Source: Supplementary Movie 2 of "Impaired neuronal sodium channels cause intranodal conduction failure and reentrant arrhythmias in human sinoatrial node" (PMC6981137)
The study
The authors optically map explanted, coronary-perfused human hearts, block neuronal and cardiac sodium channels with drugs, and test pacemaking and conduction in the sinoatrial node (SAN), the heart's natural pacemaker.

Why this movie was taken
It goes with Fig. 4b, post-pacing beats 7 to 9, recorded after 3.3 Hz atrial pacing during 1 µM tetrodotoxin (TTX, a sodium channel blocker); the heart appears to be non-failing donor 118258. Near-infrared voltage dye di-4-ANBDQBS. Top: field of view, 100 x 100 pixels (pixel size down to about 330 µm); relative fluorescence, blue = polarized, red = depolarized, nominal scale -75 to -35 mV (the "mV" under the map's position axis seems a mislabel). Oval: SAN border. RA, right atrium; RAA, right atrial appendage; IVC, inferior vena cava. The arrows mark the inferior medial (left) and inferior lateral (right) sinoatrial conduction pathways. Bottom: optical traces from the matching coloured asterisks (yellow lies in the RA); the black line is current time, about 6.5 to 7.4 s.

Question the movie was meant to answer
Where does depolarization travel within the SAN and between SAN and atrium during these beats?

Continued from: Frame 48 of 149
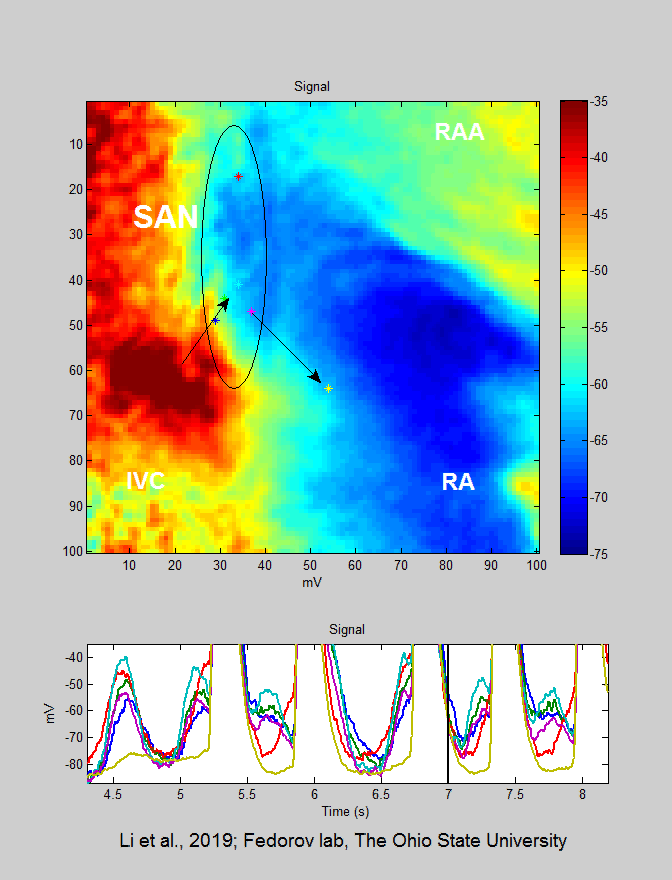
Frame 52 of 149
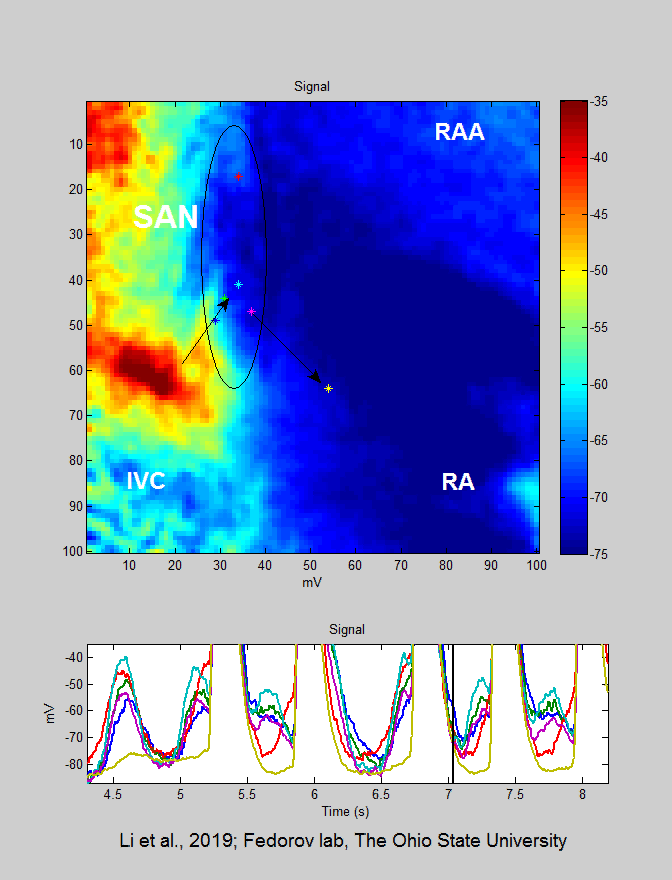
The lateral atrium and upper node are now essentially repolarized, while the medial tissue at the start of the inferior medial pathway is still depolarized. Over about 40 ms, much of the lateral atrium passes below -75 mV, where Nav1.5 channels should be recovering from inactivation. The superior and mid-node reach about -70 mV and the appendage nearly -70 mV.

The medial patch above -35 mV shrinks from about 8 to 4 mm but still outlasts everything else. It keeps contracting without sending out a front, again favouring long local action potentials. Some 35 mV now separates it from recovering mid-node across roughly 8 mm. A tongue of weaker depolarization, near -55 to -60 mV, persists along the pathway into the node's medial edge, but it too is fading. It could be slow nodal recovery, electrotonic current or optical blur.

The traces show the mid- and inferior nodal sites rising from about 7.1 s while the superior site stays polarized. This next depolarization therefore starts differently from the last, superior-led one, making pathway-driven re-excitation plausible but not yet visible.

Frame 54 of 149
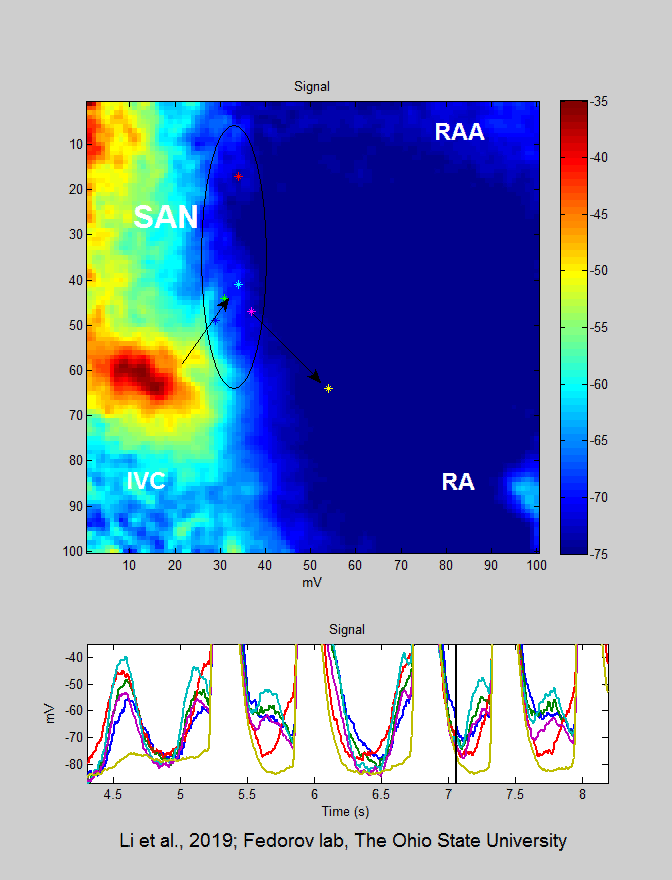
The lateral atrium and appendage have essentially returned to rest, while depolarization lingers at the start of the inferior medial pathway. In about 20 ms most of the mapped appendage falls to about -75 mV or below, its far corner near -71, so Nav1.5 channels there should be recovering and the atrium regaining its ability to fire. The superior and mid-node settle near -70 to -74 mV.

Medial tissue superior to the patch keeps repolarizing by a few millivolts. The patch's core slips only a millivolt or two, to about -36 to -37 mV, but the tissue more positive than -40 mV shrinks by about a third. The patch therefore goes on contracting from its edges while its core recovers slowly. That fits long local action potentials; slow or deep excitation sustaining the core is not excluded.

The weaker tongue in the node's medial edge fades to about -60 to -65 mV, leaving its strongest remnant toward the inferior tip. No front has entered along the pathway, so current from the patch could soon help re-excite the inferior node, but it has not visibly done so.

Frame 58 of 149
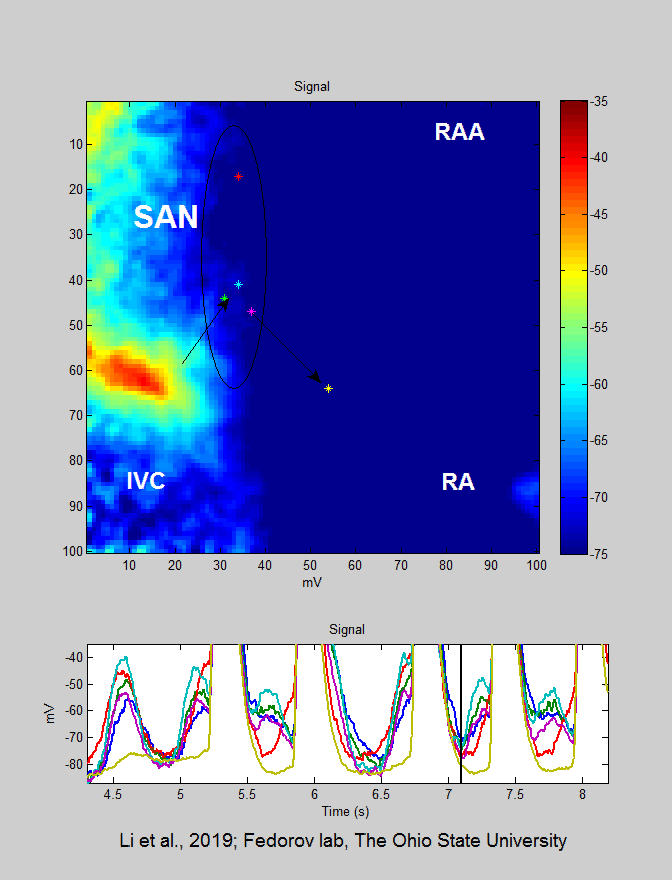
The node has reached its diastolic minimum, and the medial patch beside the inferior medial pathway is repolarizing faster. Over about 40 ms the patch core falls from about -36 to -42 mV, and nothing in it stays above -40 mV. Steady contraction followed by this fall makes a long, uneven action potential likelier than excitation sustaining it. The core still falls somewhat more slowly than nearby tissue: superior medial tissue and the IVC side each lose roughly 8 mV.

No wave has yet re-entered the node at the surface. The patch's edge toward the pathway retracts, and the tongue in the node's medial edge fades to about -65 to -70 mV. The traces place the mid- and inferior nodal sites at their turning point, near -70 to -78 mV, with the lateral atrium near -80 mV.

The patch remains about 30 mV above node only several millimetres away. It could therefore pass depolarizing current along the pathway just as nodal cells regain excitability, but ordinary pacemaker depolarization could equally start the coming rise.

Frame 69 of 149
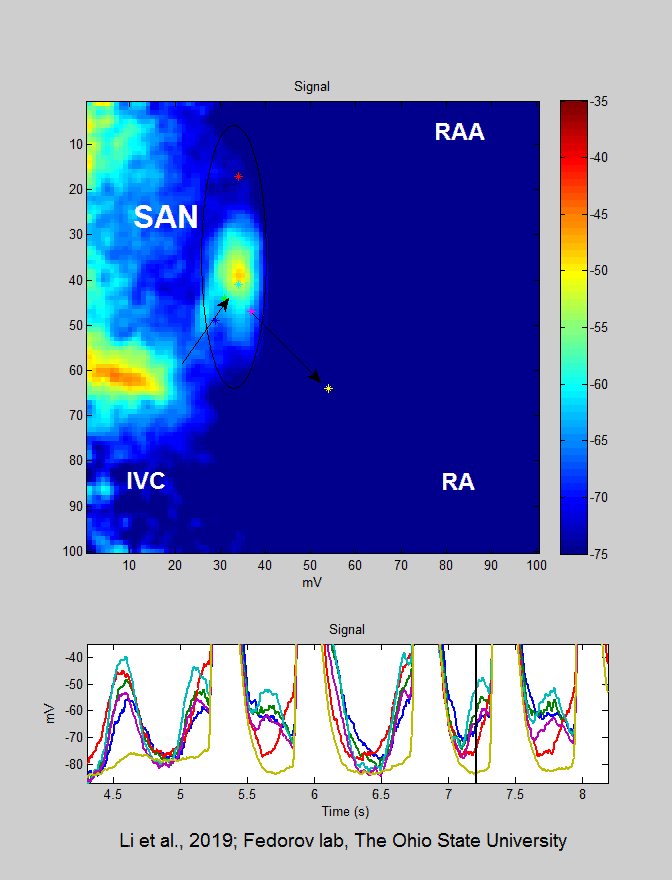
The mid-node has started the next depolarization while the superior node and atrium remain at rest. Over about 110 ms, a small focus just beyond the nodal end of the inferior medial pathway climbs from about -75 to -50 mV, then stretches to about 7 mm along the node. Its slow rise, roughly 0.3 mV/ms, fits pacemaker depolarization leading into L-type calcium current. The previous beat began superiorly, so the leading site has shifted.

Re-entry through the pathway is plausible: the focus arises beside its nodal end about 370 ms after the atrium fired, and the medial patch still sits near -45 to -50 mV. Yet no front crosses between them. The mid-node turns upward first, and tissue along the node's inferior medial edge follows only over the next 50 ms or so, later the closer it lies to the patch. The visible spread therefore runs outward from the node, although fading medial signal blurs that order. Hidden intramural conduction, steady current from the patch through this partly depolarized bridge, or an ordinary mid-nodal pacemaker all remain possible.

The lateral atrium stays near -82 mV beside the active node, so the impulse has not yet left through the inferior lateral pathway.

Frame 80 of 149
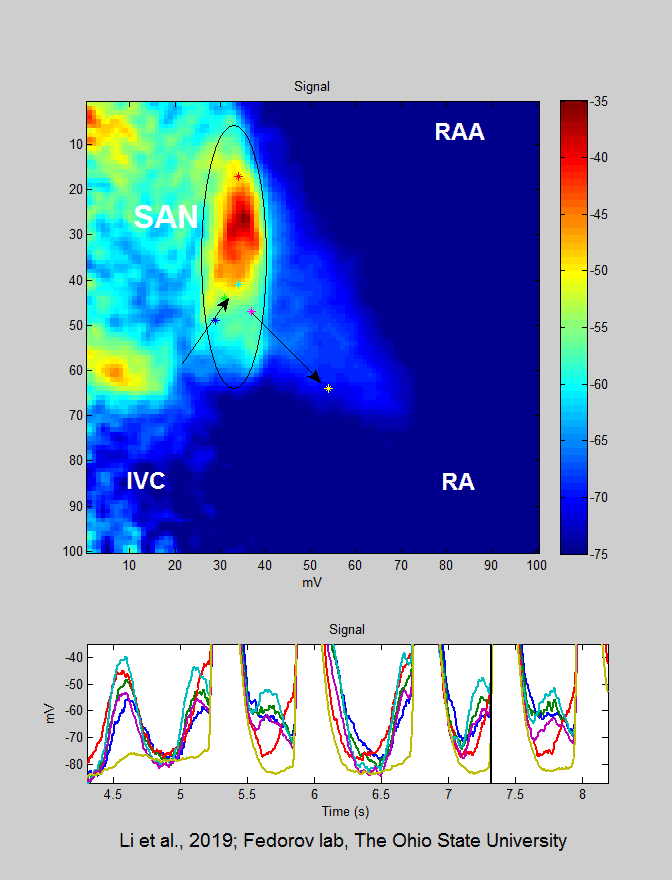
The node is conducting its impulse superiorly, and the atrium is starting to respond. Over about 100 ms, peak depolarization moves 3-4 mm from the mid-node toward the superior site, which climbs from about -75 to -53 mV while the mid-nodal site crests and sags. That handover, at roughly 3-4 cm/s, fits slow intranodal conduction better than the whole node depolarizing in place.

In the last 20 ms, lateral atrium rises to about -68 mV in a band from the node's border past the end of the inferior lateral pathway. Superior medial tissue and the nodal core, now near -37 mV, step up by about 4 mV at the same moment, so atrial signal probably contributes. Pathway exit is plausible, but no front traces it, and the nodal cells at its start have already crested near -60 mV.

The medial patch slowly fades without sending a front in, so surface re-entry remains unshown. Still, the traces put this atrial beat about 590 ms after the last, versus roughly 870 ms before that one. Such early, mid-node-first activation suits re-entry, though a faster pacemaker site could also explain it.

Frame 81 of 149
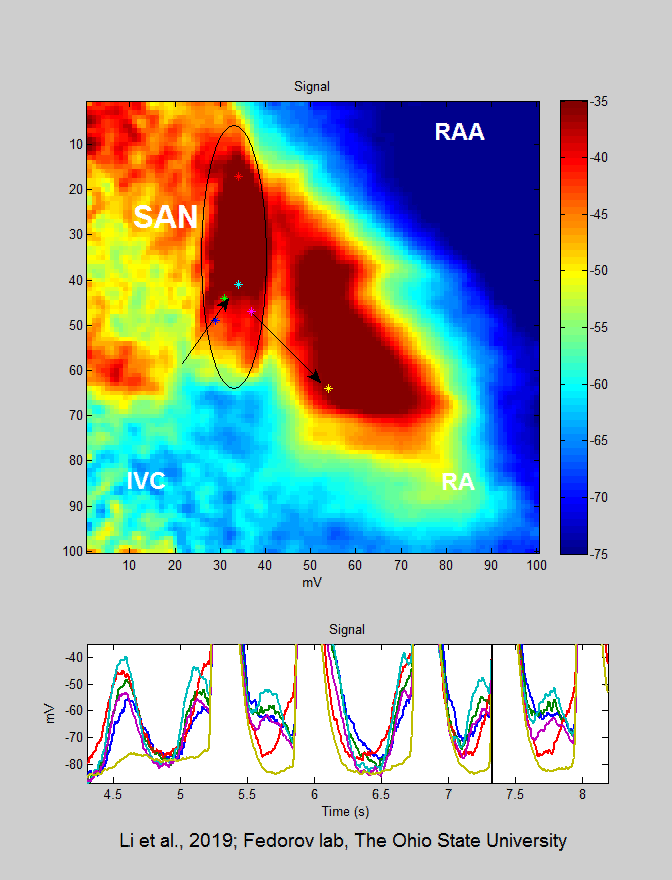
The atrium has captured this early beat too. In about 10 ms lateral atrial cells jump from about -68 mV to beyond -35 mV, roughly ten times faster than the node's climb, so Nav1.5 spared by TTX has recovered enough to regenerate the impulse about 590 ms after the last beat. The breakthrough extends about 14 mm, from beside the mid-node past the end of the inferior lateral pathway. Near-simultaneous firing over that length suggests a broad wave surfacing from within the wall.

The strip along the node's lateral border still lags, near -47 mV where the pathway crosses but about -40 mV beside the upper node. No surface front follows the inferior lateral pathway, and a more superior exit remains possible.

The inferior node, stalled near -57 mV, jumps to about -42 mV, while medial tissue rises by about 10-15 mV. As in the last beat, this is too abrupt for slow nodal spread, so atrial feedback or overlying atrial signal is likelier. The IVC side and appendage have yet to fire.

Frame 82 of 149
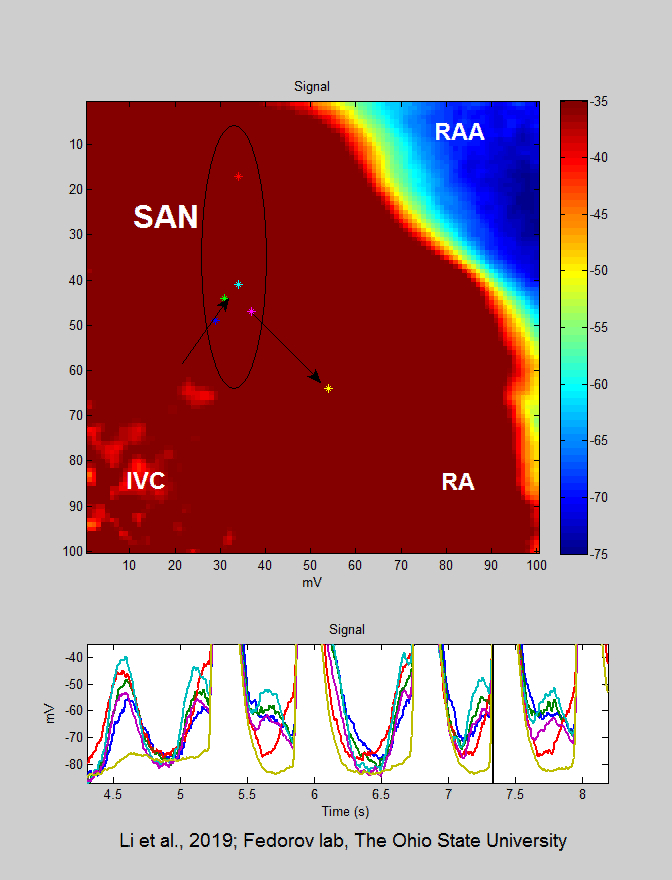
The atrium has now activated almost everywhere except the appendage, about 10 ms after the lateral breakthrough. The front toward the appendage advances some 4-7 mm, roughly 0.4-0.7 m/s, without lagging laterally, so spared Nav1.5 supports brisk conduction despite the shorter recovery since the last beat. Far appendage tissue rises by several millivolts ahead of the front, again suggesting deeper trabecular activation or optical blur.

Medial tissue fires too, and the IVC side leaps from about -60 to around -40 mV or beyond without a visible front, while a small area beside the inferior nodal tip remains near -38 mV. These areas also fired late last time, as expected if medial and lateral waves converge there. The atrial sequence is thus broadly repeated although the node's leading site shifted, perhaps because both beats leave by a shared exit route.

The strip along the node's lateral border has filled, and the whole node exceeds the ceiling, so re-entry through the inferior medial pathway is again hidden.

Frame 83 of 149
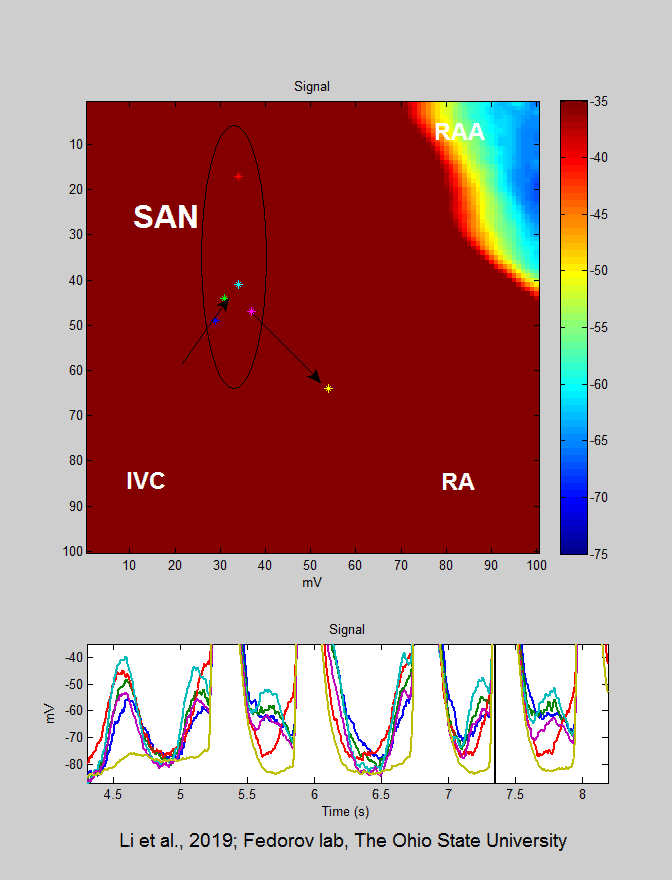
The right atrium is passing this beat on to the appendage, and its wave turns as it goes. In about 10 ms the front advances some 5-6 mm on the superior side but only 2-3 mm laterally, roughly 0.5-0.6 versus 0.2-0.3 m/s, so the even advance in my last note was brief. The previous beat slowed laterally in a similar way despite its longer recovery interval and superior nodal start. That recurrence favours fixed bundle geometry or wall thickness over incomplete Nav1.5 recovery, though locally stronger sodium channel block could also repeat.

Far appendage tissue rises by about 8-10 mV, well ahead of the steep front, which again points to deeper trabecular activation mixed with blur.

The last IVC patches and the small area beside the inferior nodal tip now pass -35 mV with no front crossing them, consistent with medial and lateral waves meeting. The node and both pathways remain above the ceiling, so re-entry stays hidden.

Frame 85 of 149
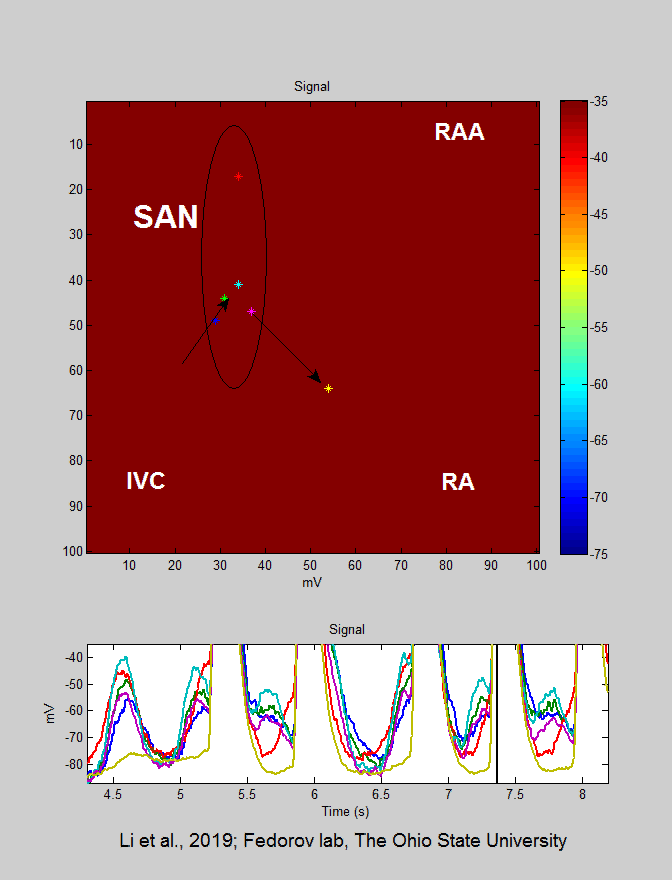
The appendage has finished depolarizing, so this early beat has now activated the whole mapped atrium. In about 10 ms the front advances some 5-6 mm along most of its length, roughly 0.5-0.6 m/s, leaving only the far corner near -50 mV; 10 ms later that corner has fired too. The slow lateral stretch was therefore brief again, as in the previous beat, which supports local bundle or wall structure as its cause.

Getting from lateral breakthrough to full activation of that last corner took about 40 ms, versus about 50 ms before. The broader breakthrough this time may explain the difference, which is only one 10 ms sample. The wave is at least not slower after only 590 ms, so the Nav1.5 spared by TTX had recovered enough for atrial conduction.

The node, medial tissue and both pathways are all above -35 mV. That hides the plateau and any re-entry; the test comes with repolarization, when late medial tissue could again face recovering mid-node.

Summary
The sinoatrial node generates slow, probably calcium-driven impulses and passes them to a fast atrium that fires with Nav1.5 spared by partial TTX block. The notes follow the system from about 6.53 to 7.36 s. From 6.53 to 6.72 s the superior node led, a mid-nodal focus joined, and the inferior node lagged. The lateral atrium broke through near 6.74 s, and the appendage finished about 50 ms later. Repolarization appeared at about 6.93 s. It was uneven: lateral atrium and upper node recovered first, while medial tissue beside the inferior medial pathway stayed depolarized, still near -45 to -50 mV at 7.20 s. By then the mid-node was rising while the superior node and atrium rested. Depolarization spread superiorly at roughly 3-4 cm/s, and the atrium fired again at about 7.33 s, some 590 ms after the previous beat rather than 870 ms. The rest of the file shows a third cycle. The medial patch persisted longer, the mid-node led again, and the atrium fired near 7.95 s. The traces also show a nodal hump near 4.6 s without an atrial upstroke, suggesting exit block.

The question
Partly. Within the node, the first beat was mainly superior-led (frames 1-21). The second and third began mid-node, beside the nodal end of the inferior medial pathway, and spread superiorly (frames 58-80 and 112-143). Atrial breakthrough near and beyond the inferior lateral pathway fits exit there (frames 21-22, 80-81 and 143-144), but no surface front traces that pathway, and simultaneous medial activation leaves another exit possible. The movie's own legend describes SAN macro-reentry: out by the inferior lateral pathway and back by the inferior medial one. Such loops occur in remodelled canine nodes (PMC4325882) and in human node models with sodium current block (PMC10760897). Site, early timing and persistent medial depolarization fit that reading. In the third cycle a continuous bridge near -55 to -60 mV joins the medial patch to the rising mid-node (about frames 116-134). The return limb itself is not seen: in the second beat the mid-node turns upward before the pathway tissue nearer the patch, and the display ceiling hides the node at frames 23-41. An accelerated mid-nodal pacemaker is not excluded.

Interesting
1. *Persistent medial depolarization.* Tissue beside the inferior medial pathway outlasted the mid-node after both atrial beats, and part of it stayed above -35 mV until about 7.9 s in the third cycle. The companion movie, where the node fires without the atrium, lacks this bright patch, which ties it loosely to atrial firing. It could supply current for re-excitation, but a similar patch also preceded the slow first beat, so it is not sufficient. Long action potentials, deep excitation and local baseline drift remain possible. Microelectrodes, transmural mapping and late sodium current block could test this.

2. *Short intervals and leading site.* Atrial beats near 5.86, 7.32 and 7.95 s follow intervals of about 590-635 ms, each after an early mid-nodal hump with the superior site late; two of the three were seen on the map. This suggests one recurring mechanism, re-entry or a second pacemaker. Leading site alone cannot decide: in the companion movie the mid-node also leads and spreads superiorly without any atrial beat to re-enter from. Cutting the medial pathway, or resetting with timed stimuli, would separate them.

3. *A fixed atrial route.* The first two beats slowed briefly at a similar lateral stretch before the appendage, despite different nodal starts. Muscle architecture is likely, regional sodium channel block possible. Pacing from several sites before and after TTX, followed by fibre histology, would test it.

